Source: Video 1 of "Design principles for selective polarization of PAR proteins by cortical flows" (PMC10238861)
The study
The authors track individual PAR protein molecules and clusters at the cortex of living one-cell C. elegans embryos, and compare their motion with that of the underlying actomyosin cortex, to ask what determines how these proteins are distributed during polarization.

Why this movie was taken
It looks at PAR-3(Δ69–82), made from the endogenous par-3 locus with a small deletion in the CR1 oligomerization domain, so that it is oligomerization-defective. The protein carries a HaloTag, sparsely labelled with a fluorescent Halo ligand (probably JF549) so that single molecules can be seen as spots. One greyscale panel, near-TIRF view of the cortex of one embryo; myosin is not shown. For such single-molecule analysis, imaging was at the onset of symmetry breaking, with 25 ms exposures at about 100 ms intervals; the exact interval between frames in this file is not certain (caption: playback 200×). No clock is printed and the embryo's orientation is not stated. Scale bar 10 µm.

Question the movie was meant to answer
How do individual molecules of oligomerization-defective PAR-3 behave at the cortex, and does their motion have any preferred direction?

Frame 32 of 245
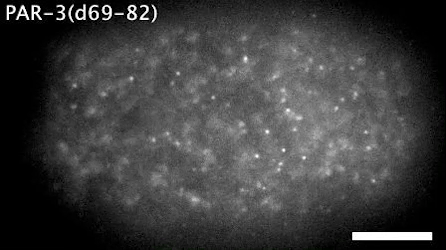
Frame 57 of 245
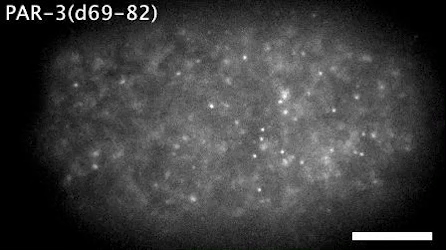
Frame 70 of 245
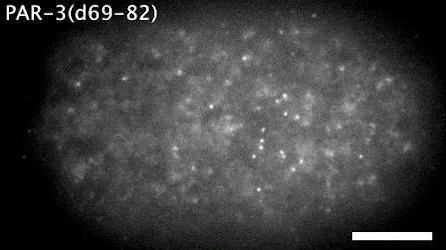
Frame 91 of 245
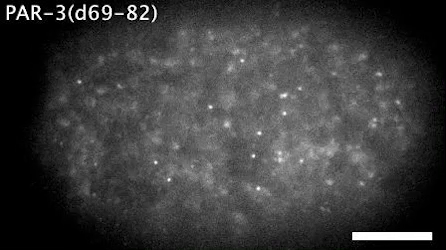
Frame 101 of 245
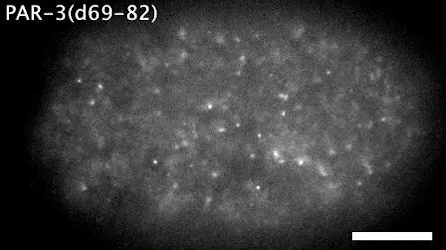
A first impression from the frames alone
One upper mid-cell position stays occupied for about 22 s by an oligomerization-defective protein. Seen: in almost every sampled frame from about 21 to 238 a spot lies on one smooth path that drifts about 2 µm left and slightly upward. It blurs or dims around frames 49, 84 and 98-105, then sharpens again. If this is one molecule, it outlasts the roughly 16 s stays already noted and is very long for a protein expected to bind mainly as a monomer. If it is several molecules in succession, the moving site itself is unusual: a cortex-attached landing site that recaptures PAR-3. Both readings point to something other than CR1 self-assembly holding PAR-3. Identity through the blurred frames is not certain.

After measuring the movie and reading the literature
Non-clustering PAR-3 occupies one cortical spot 24 s
In one embryo, one spot of a PAR-3 protein that should not self-cluster can be followed on the moving cell cortex for about 24 seconds, but whether it is one molecule or two in turn cannot be settled, and a slow-binding state of such PAR-3 is already published.

PAR-3 normally stays on the C. elegans zygote cortex by clustering through its CR1 domain. Here part of that domain is deleted and the protein sparsely labelled, so brief visits are expected. The first reader saw one upper mid-cell position occupied for about 22 s, and proposed one very long-lived molecule or a moving site that recaptures molecules.

What cannot be tested comes first: the film ends before the spot does, so there is no final step; there is no free-dye or untagged control; and only one embryo of this mutant is shown. One test came out against identity. Run from all 27 bright spots of frame 9, the rule that gives an unbroken track takes 3 to the last frame, but two of these converge on one spot, so the rule can pass from one molecule to another. A stricter linker splits the candidate at frame 95/96.

What is seen: a spot lies on the path in 240 of 240 frames from about frame 6 to the end, about 24 s at 100 ms, drifting 2.3 µm by frame 231. Of 35 long tracks, 25 also move left, at a median near this mutant's published flow. Brightness holds one slowly rising level except for two short rises. At frames 93-99 a second spot is present and the path makes its largest step, 0.36 µm. If the molecule changed there, the stays are 9 s and at least 15 s. The file is smoothed over about five frames, hiding short gaps.

The interpretation is partly supported. The spot belongs to a long-lived minority: 8 of 27 bright spots can be followed for 10 s or more. Of 11 ended long tracks, 6 drop cleanly to background and 5 do not. Mobility is low and sub-diffusive. A recapturing site is not needed: apparent returns mostly look like link breaks or neighbours and other spots are not enriched around the path, but it is not excluded.

Long tracks also occur in 7 of 7 panels of the other movies, all other proteins or variants. The strain is kept over a balancer, so maternal wild-type PAR-3 is possible.

The source paper measures diffusivity and coupling of this mutant, not lifetime, and argues for a slow-exchanging pool. PMC11383301 reports a sub-diffusive, slow-releasing state of oligomerization-defective PAR-3 with a mean life of about 3 s. This spot is best read as a possible long example of that known kind; its anchor is untested.

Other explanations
(a) A cortex-attached landing site that recaptures molecules, about 10%. FOR: a handover at frame 96 is possible; 7 of 27 ended long tracks were followed by signal near the extrapolated place against 4.5% in nearby control places; 4 of 11 ends stay lit. AGAINST: on my reading of the strips most of the seven are link breaks, merges or neighbours, with at most one weak dark gap and return. Other spots are not enriched near the path: 0.20 at 3-6 px against 0.84 at 20-28 px, and 0.32 against 1.02 for 20 other long tracks; close pairs are partly unresolvable, so this is not decisive.
(b) Dye or debris on coverslip or eggshell, about 5%. FOR: some long spots hardly move, e.g. (256,44), (185,86), (71,199). AGAINST: the candidate moves 2.3 µm left, and 25 of 35 long tracks move left faster than 2 µm/min.
(c) A cortical particle that is not Halo::PAR-3 (free dye in a vesicle, autofluorescence), about 10%. FOR: no no-tag or free-ligand control. AGAINST: its brightness matches other long-lived spots, and 6 of 11 of those ending show clean drops.
(d) Residual oligomer or hetero-oligomer, about 15%. FOR: long life; sparse label would show one dye per complex; the strain is kept over hT2. AGAINST: mNG::PAR-3(d69-82) shows almost no cortical signal (Fig. 3B); the phenotype assays used homozygotes (Fig. S1C-D), though the parent of this embryo is not stated.

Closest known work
PMC11383301 (opened), the nearest: single-molecule imaging of PAR-3(V80D,D138K)::GFP in C. elegans zygotes finds a diffusive fast-releasing state and, 'unexpectedly', a sub-diffusive slower-releasing state with mean lifetime of about 3 s; a 14-residue CR1 deletion gave similar recruitment results (its Fig. S4, cited in text). Same: oligomerization-defective PAR-3 held at the cortex with low mobility for seconds. Left as new: one spot followed for 9 + 15 s or 24 s, carried 2.3 µm, with another tag and allele at another stage (establishment rather than maintenance). No new state or mechanism is shown.
PMC10238861 (source, opened): slow pool argued and modelled; mutant lifetimes not found.
Chang & Dickinson 2022 and Arata et al. 2016: not found by search, not opened; known here only through the source paper's statement that they imply mean lifetimes of about 1 s with longer-dwelling sub-populations.
PMC5563072 and PMC5583741 appeared in searches, not opened.

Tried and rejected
1. First tracker hopped to the neighbour at frames 95-102 and gave a false dimming; replaced by nearest-maximum tracking, whose own limits are shown in a check.
2. Dimming as focus change: the mean level falls about 15% near frame 111, not at the spot's blurs.
3. Recapture: the 7 of 27 excess mostly did not survive inspection and nearby spots are not enriched; weakened, not excluded.
4. Ranking of variants by lifetime: not trusted, because smoothing and crowding differ.
5. Literal 200x playback: would imply seconds per frame at ordinary display rates and drift far below the published flow; rejected by inference.
6. Claim that several long spots vanish in one drop: now counted, 6 of 11; the 161-frame spot at (76,87), which looked like a loss in a check, is a link break that continues.

